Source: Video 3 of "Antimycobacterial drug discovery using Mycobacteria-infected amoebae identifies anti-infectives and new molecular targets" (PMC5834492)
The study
The authors test 168 compounds of the GlaxoSmithKline TB-set on Mycobacterium marinum, a relative of the tuberculosis bacterium, in broth and inside host cells (amoebae and the mouse microglial line BV2).

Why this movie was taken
It is one of three example movies of the BV2 infection assay; the others show vehicle control and another compound. Here infected BV2 cells are kept with one unnamed TB-set compound. Bacteria were spun onto the cells and those outside washed off; 50,000 infected cells per well in DMEM with serum, 32 °C. Grey is transmitted light (host cells); green is GFP made by the bacteria, a readout of bacterial mass that can persist in dead bacteria. Single merged view, high-content widefield microscope, 20x objective. The printed clock runs from 0 to 72 h over 73 frames, about 1 h per frame if evenly spaced. No scale bar. Compound dose for this movie is not stated.

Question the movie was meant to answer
How do the bacterial GFP signal and the host cells behave over three days with this compound present?

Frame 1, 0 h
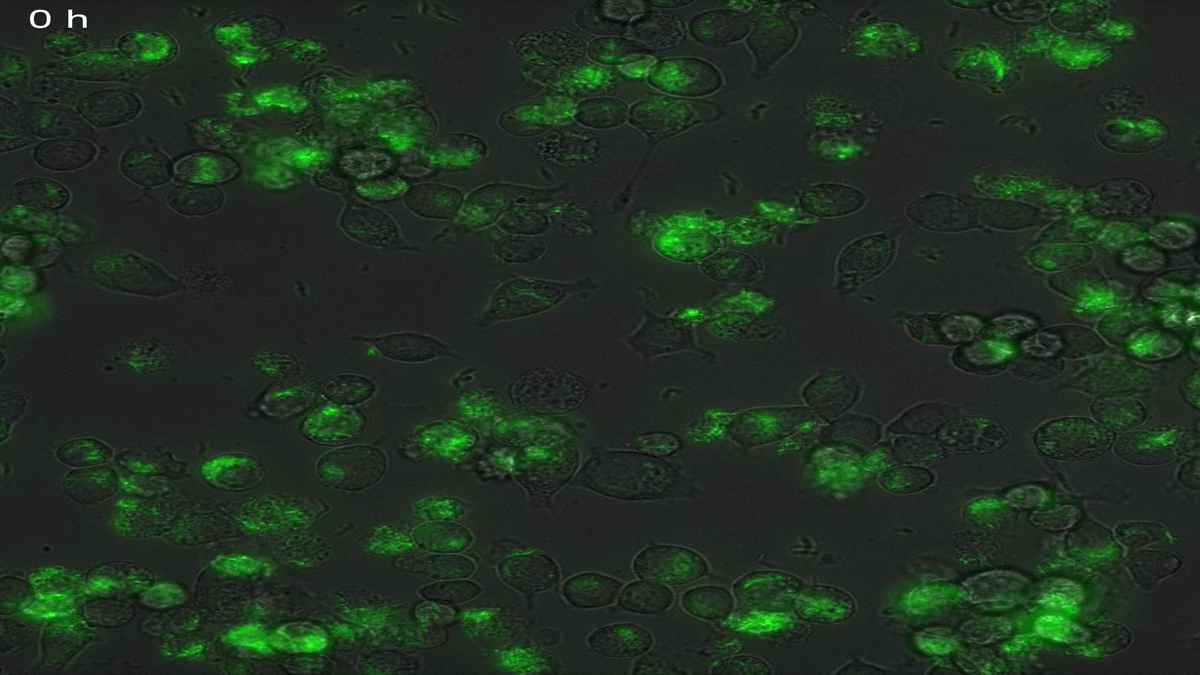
BV2 microglia are phagocytes that engulf *Mycobacterium marinum* into vacuoles. In other macrophage work, this bacterium blocks phagosome maturation, damages the vacuole membrane through its ESX-1 secretion system, reaches the cytosol, and can kill its host and spread to neighbours. At 32 °C the bacterium is near its preferred growth temperature, and the microglia are somewhat cool. To act on internalised bacteria, the compound must cross the host membrane, usually the vacuole membrane, and the waxy mycobacterial wall, or else act through the host cell. The movie tests whether bacterial mass then rises, stalls or falls, and whether the microglia survive.

At 0 h the infection is established but uneven. Some microglia hold dense GFP-bright bacterial masses, others only scattered specks or almost none, as expected if uptake varies and bacteria arrive in clumps. Diffuse glow over piled-up cells partly reflects out-of-focus bacteria, so load there is hard to judge. Many microglia are round and smooth-edged, and some are spindle-shaped with processes, so they are attached and probably healthy. A few are grainy with poorly defined borders, probably already damaged by infection or handling. Sparse rod-like specks between cells are probably bacteria that survived washing. GFP cannot yet distinguish live bacteria from dead ones.

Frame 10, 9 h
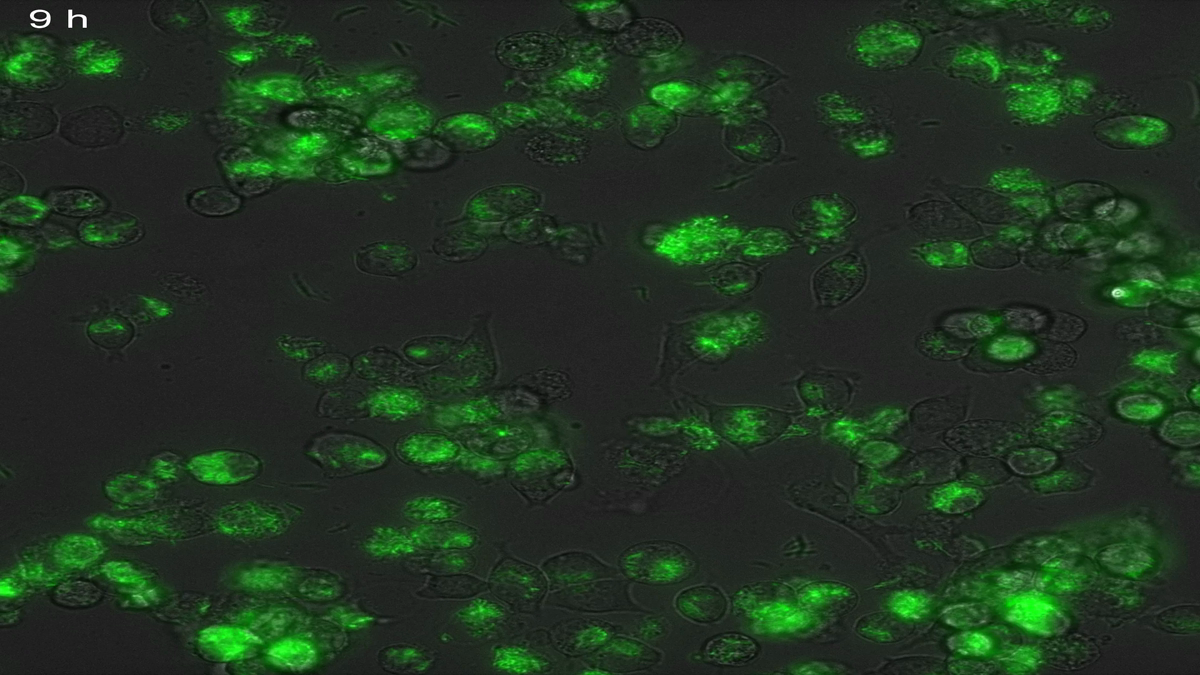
The bacterial GFP load rises by roughly a third to a half over 9 h, so the compound has not halted signal accumulation. That is less than one doubling, and probably means net growth slower than the several-hour doubling expected of *M. marinum* in good medium. Ongoing GFP synthesis without division, rounding that concentrates bacteria, and late uptake could also contribute.

Some hosts fail at once. The heavily loaded microglia beside the large mass near the centre of the field has a smooth border at 0 h and none by 1 h, leaving ragged GFP-bright bacteria. That exposed mass then brightens almost in place, by about a tenth between 1 and 9 h, so bacteria seem able to keep accumulating signal after host rupture.

Other microglia respond unevenly. Many smooth-edged cells move and regroup, and several keep angular bodies or processes, so there is no general host collapse. One large, spread, weakly infected cell below the centre keeps its border through 5 h, contracts and roughens at 6 h, becomes a refractile, blebbing body at 7 h and a flat granular remnant by 8 h. Shrinkage and blebbing followed by border loss fit apoptosis with secondary necrosis, though no marker identifies the pathway; its low GFP means heavy bacterial load need not be the cause.

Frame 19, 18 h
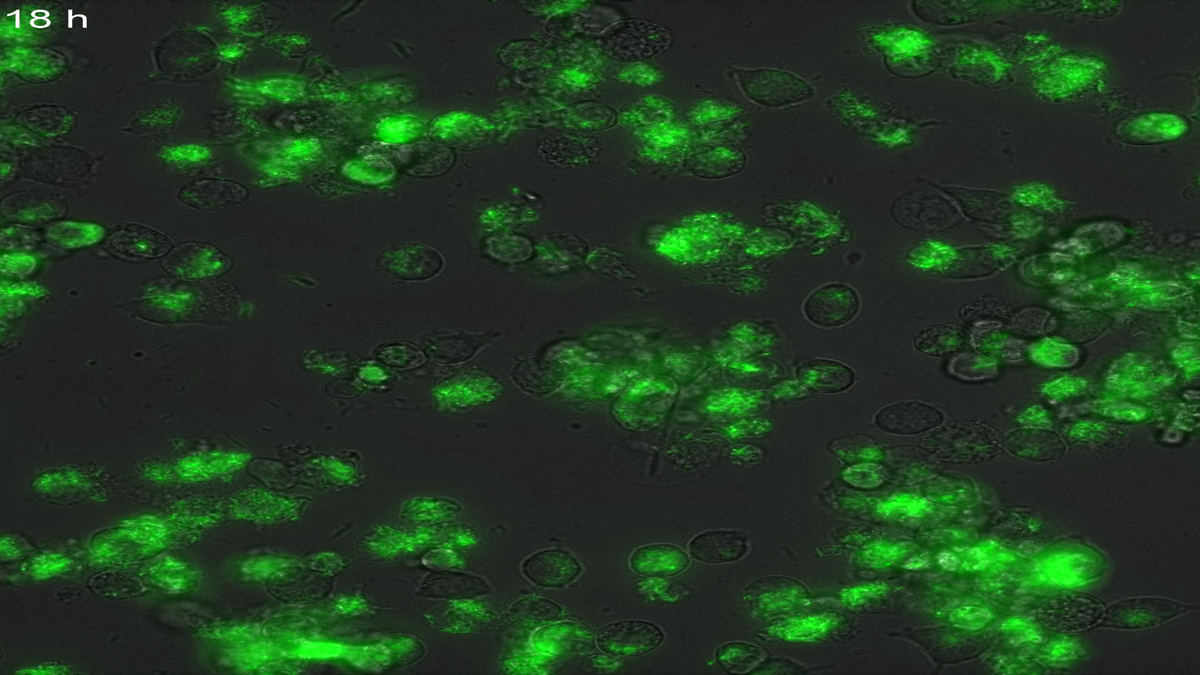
The bacterial GFP load keeps rising and has roughly doubled since 0 h, so the compound still has not stopped signal accumulation. The paper's vehicle movie also shows about a doubling by 18 h, so no slowing by the compound is evident at this stage. Several isolated masses brighten almost in place, favouring growth or continued GFP synthesis over host crowding alone. They include the large ragged mass near the centre, which gains about a further seventh although its host border is long gone.

The microglia also concentrate the infection by gathering. One group left of centre compacts by about 14 h, then shifts toward cells on its right and joins them by 18 h; the lower-right pile enlarges too. Phagocytes probably follow signals from infected or dying neighbours, though BV2 cells can also clump through weak attachment. Overlap and out-of-focus glow exaggerate bacterial load there.

Fewer microglia keep angular bodies or processes, suggesting weaker attachment or stress. Yet a heavily loaded round cell leaves its small rosette with its edge intact, so high load is not immediately lethal.

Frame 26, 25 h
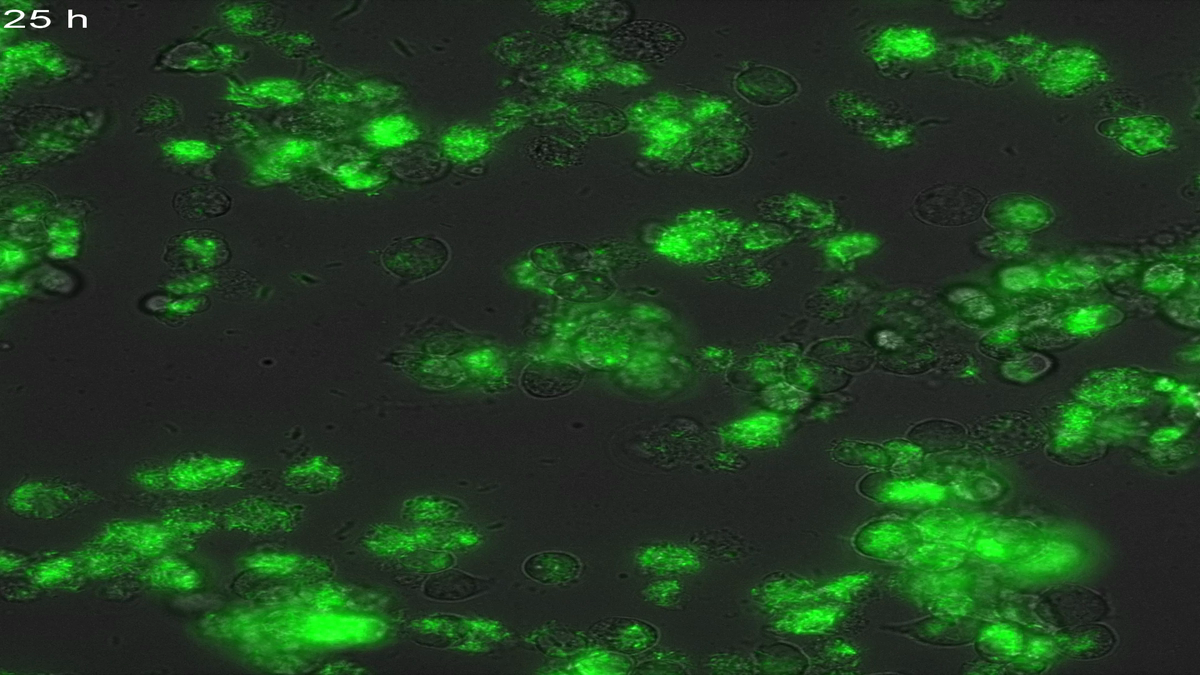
Host-cell death spreads among heavily loaded microglia while bacterial GFP rises by nearly a fifth. The heavily infected cell at the upper right keeps a smooth edge through 23 h, blebs around its rim at 24 h, and at 25 h is a contracted body with one large bleb but still a mostly continuous border. Blebbing and contraction fit an apoptosis-like death under way rather than sudden lysis, though no marker identifies it. Another loaded cell near the bottom centre, intact at 18 h, is a ragged bacterial cluster by 20 h, and its lightly infected neighbour becomes a grainy remnant over the same two hours. High load is therefore tolerated for hours but not indefinitely, and low load is no safeguard. The newly exposed bottom-centre bacteria go on brightening through 25 h, so host rupture does not end signal accumulation.

Surviving microglia remain motile: the central group compacts and joins cells above and to its left. The lower-right pile's brightest mass blurs by 24 h as it probably leaves focus, so its changing glow does not measure growth or killing. Among stationary ragged masses, dim ones brighten clearly and the brightest only a little, partly because saturation hides further increase.

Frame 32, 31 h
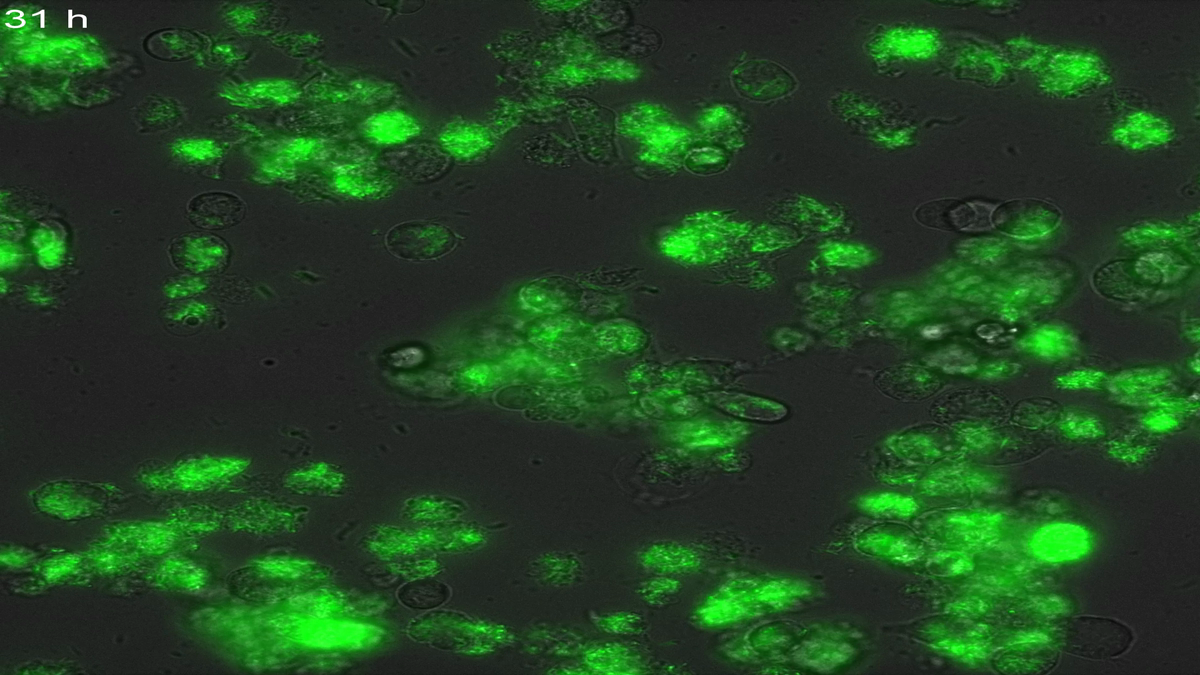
Surviving microglia keep redistributing the infection while bacterial GFP rises by a further tenth or so. The central group joins infected cells to its right by about 27 h, and an elongated, smooth-edged cell carrying bacteria remains at that aggregate's edge, so infected hosts can still move and change shape. The group right of centre also piles up. Small, highly refractile bodies gather along its lower edge from about 28 h, probably shrunken dying cells or their fragments.

In the lower-right pile, the blurred mass becomes a sharp, saturated disc between 27 and 28 h. That is too fast for mycobacterial growth, so a packed, rounded host or bacterial ball probably moved back into focus.

Host loss continues. The blebbing loaded cell at the far upper right rounds up inside a closed border that holds through 30 h, then loses it by 31 h and leaves a compact bacterial mass. About seven hours thus separate its first blebs from rupture, fitting apoptosis-like death with late membrane failure. A weakly labelled round cell above the bottom-centre pile goes from smooth-edged to a grainy remnant between 25 and 26 h, so light infection does not spare a host. Several other lightly infected cells stay intact. The dimmer stationary masses continue to brighten, while the brightest change little, where saturation hides part of any gain.

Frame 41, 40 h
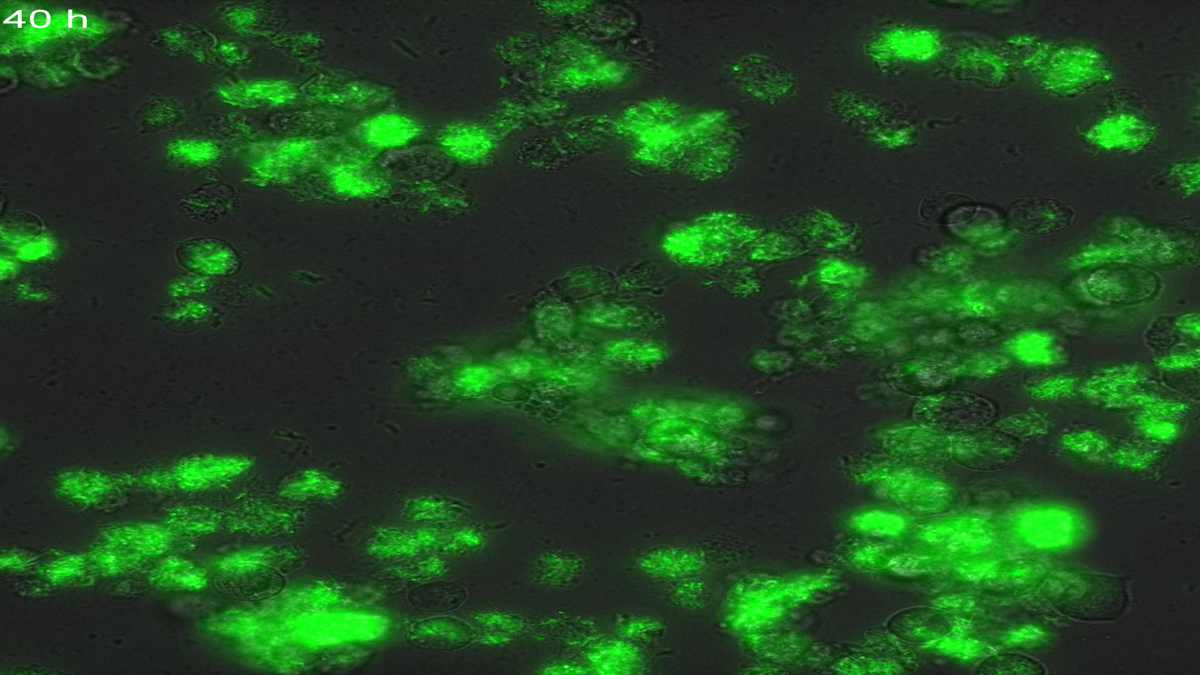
Host death continues among lightly infected microglia while bacterial GFP still climbs, by about 16% from 31 to 40 h. Several faintly labelled round cells along the top and left lose their smooth borders and become grainy remnants, so low load gives no lasting protection. Below the right-of-centre group, one small cell contracts into a refractile body by 34 h and is a ragged, GFP-speckled cluster by 36 h. Shrinkage followed by membrane failure fits apoptosis with secondary necrosis, though no marker identifies the pathway. Neighbours, lost support, prolonged culture or compound toxicity could contribute.

Some microglia remain active. The elongated infected cell stretches a thin process toward the lower-right pile by 37 h, folds back with a rounded tip by 38 h, stretches out again in another direction at 39 h with a granular end, and is no longer visible at 40 h. It probably retracted into the aggregate or broke up; no bacterial transfer is evident. The central aggregate partly separates into two lobes. Farther right, two adjacent cells become concentric outlines by 37 h, through stacking or possibly engulfment.

Ragged masses brighten and thicken in place without visibly spreading into cleared areas. This fits clumped growth among dead-cell remains, as reported for *M. tuberculosis* in dead human macrophages (PMC5319838), although continued GFP synthesis without division could look similar.

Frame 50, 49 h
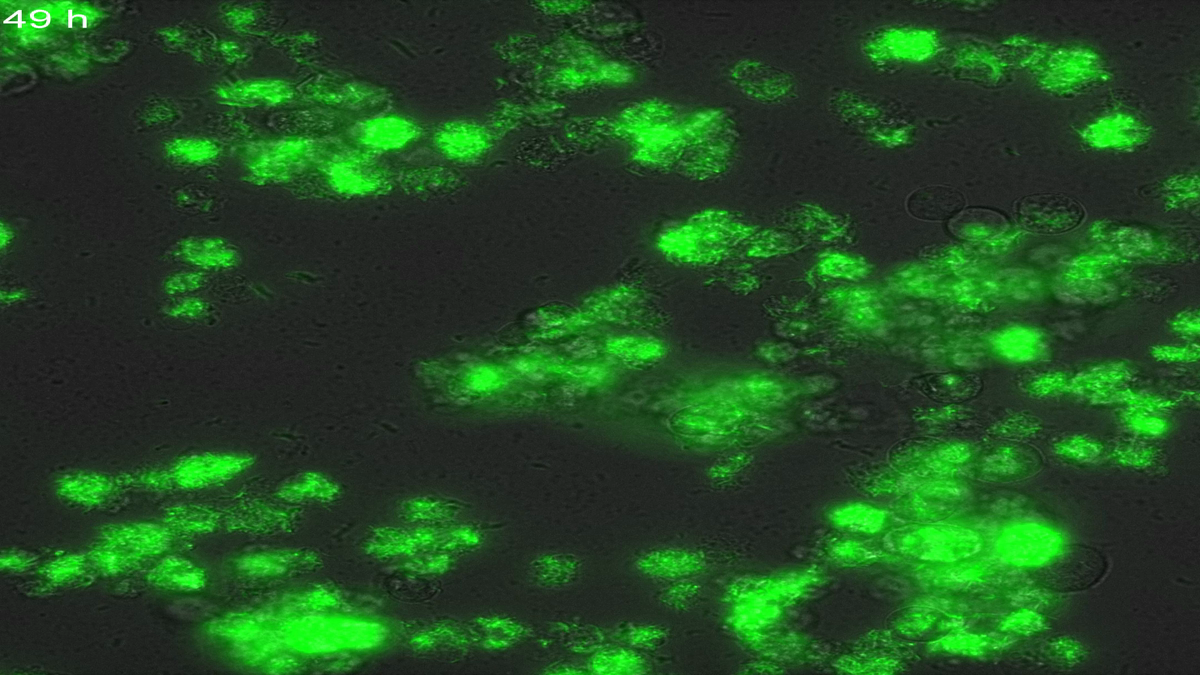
Microglia keep dying while bacterial GFP rises by about another tenth, so bacterial accumulation does not depend on host survival. An infected cell at left shows this directly: its border is intact at 40 h and gone by 42 h, yet the GFP of its bacteria goes on increasing, by about a quarter from 40 to 49 h.

Two deaths repeat the shrink-then-rupture sequence. A large grainy cell above the lower-right pile still has its border at 42 h, contracts into a refractile body at 43 h, and is GFP-speckled fragments by 44 h. A large, nearly unlabelled cell in the upper-left group collapses into refractile fragments by 45 h and fades by 49 h; ragged bacteria beside it belong to a neighbour that failed earlier. This fits apoptosis followed by secondary necrosis, though lytic death is possible.

Some hosts persist: the large, weakly labelled cell beside the lower-right pile rounds up with its edge intact, and within the pile a smooth outline surrounds a dense bacterial mass from about 45 h, either an intact host or a cell overlying bacteria. The concentric pair shows two offset outlines again by 41 h, favouring stacking over engulfment, and becomes grainy by about 46 h.

Released bacteria stay clumped as they brighten, consistent with growth in place; GFP cannot show what fraction is alive.

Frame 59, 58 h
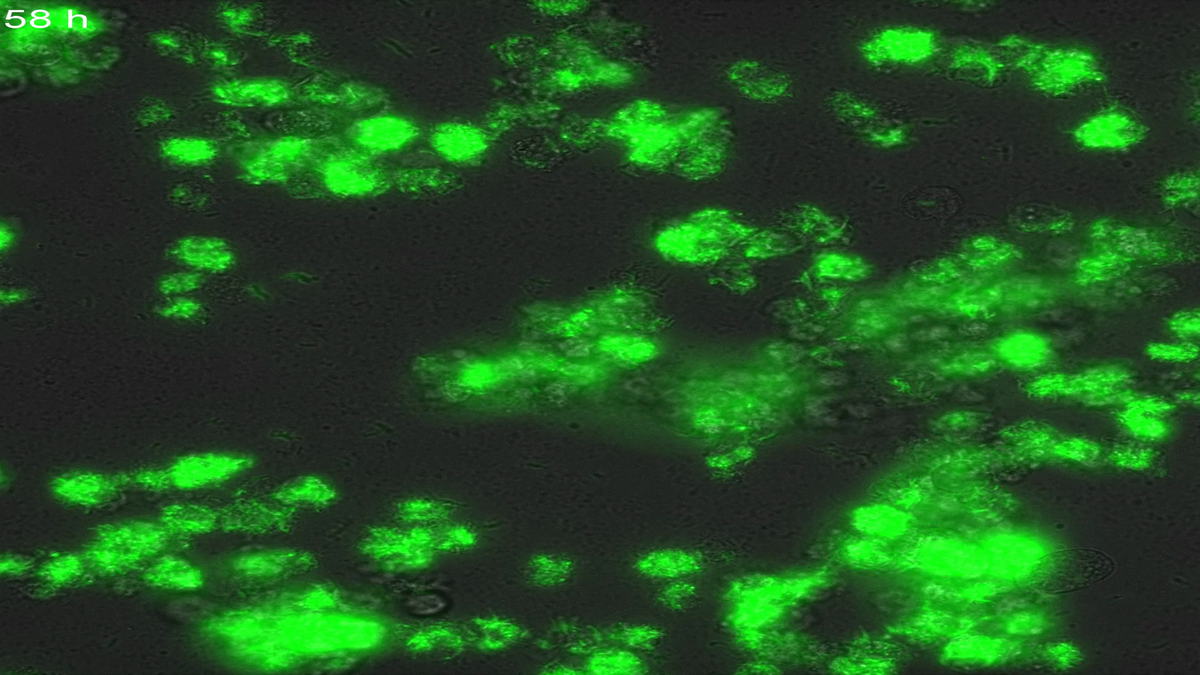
Most remaining smooth-edged microglia now fail, leaving few hosts that look intact, while bacterial GFP rises by roughly a further tenth. Beside the right-of-centre group, a GFP-speckled cell shrinks and loses its border by about 50 h. A large round cell atop the lower-right pile breaks up by 52 h. Two round cells along the right-of-centre group's upper edge hold their borders through 54 h and lose them by 55 h. The weakly labelled cell beside the pile turns grainy but keeps a continuous border at 58 h. Lightly and heavily loaded hosts are thus lost alike, so toxic surroundings, prolonged culture or the compound may add to the effect of bacterial load.

Within the pile, GFP increasingly fills the oval previously outlined around a dense mass, possibly through local growth, though packing or refocusing could do the same. Between about 56 and 58 h, this mass and its bright neighbour draw together while another shifts inward, suggesting pulling by surviving cells or passive collapse of weakened attachments.

Elsewhere, exposed bacterial masses barely move but continue to brighten, several by 5 to 15%, with little outward spread. They are therefore still accumulating GFP after host loss, most simply through slow growth in place, though signal alone cannot show how many are viable.

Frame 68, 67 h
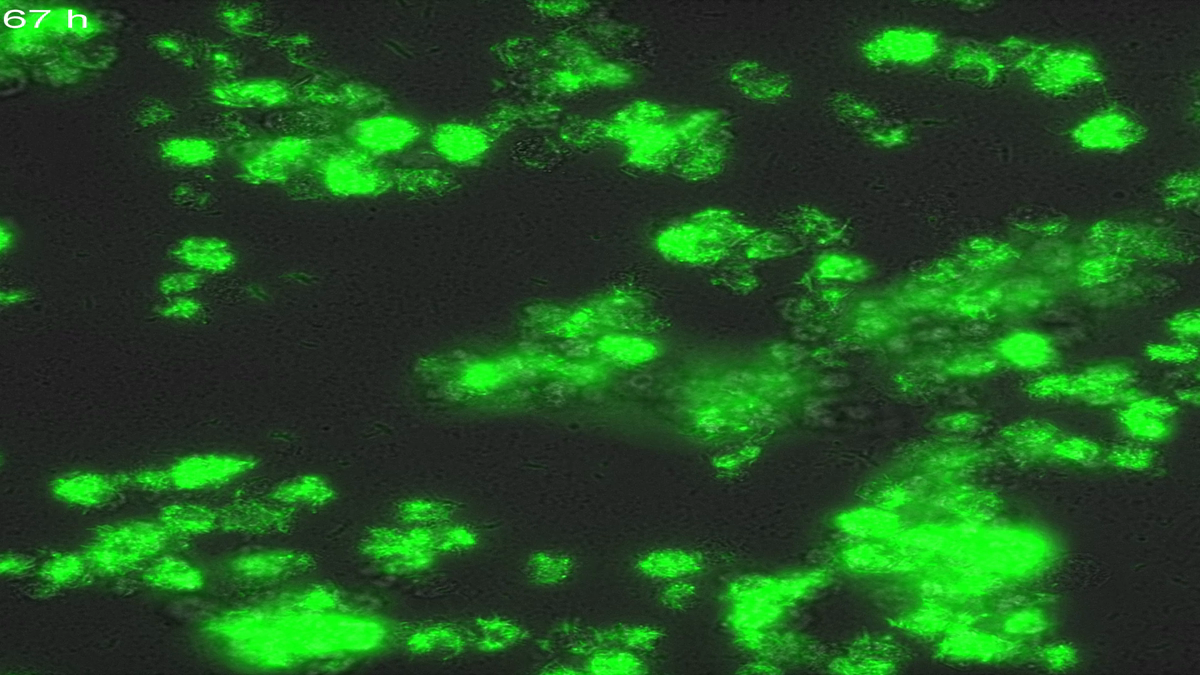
The last recognisable microglia are failing, and without live hosts to move them the bacterial masses are almost fixed in place. The weakly labelled cell beside the lower-right pile contracts into a rounder body by 59 h, keeps a continuous border through 62 h, loses it by 63 h and persists only as a faint ghost to 67 h. Along the pile's upper right edge, refractile bodies appear by about 59 h and disperse over the next several hours, probably blebs or fragments of another dying cell.

Within the pile, the dense neighbouring masses merge into one broad GFP-bright body by 60 h and then change little in outline. That is too fast for growth alone; collapse or rupture of enclosing hosts, with bacteria settling together, is more likely.

Bacterial GFP rises by only about 7% in these nine hours, and exposed masses brighten slightly without spreading. Accumulation is therefore slowing but has not stopped, and the signal gives no sign of clearance. Host loss, nutrient depletion or crowding could slow growth. Saturation in the densest masses also hides part of any gain, so the true slowdown is probably smaller than it looks.

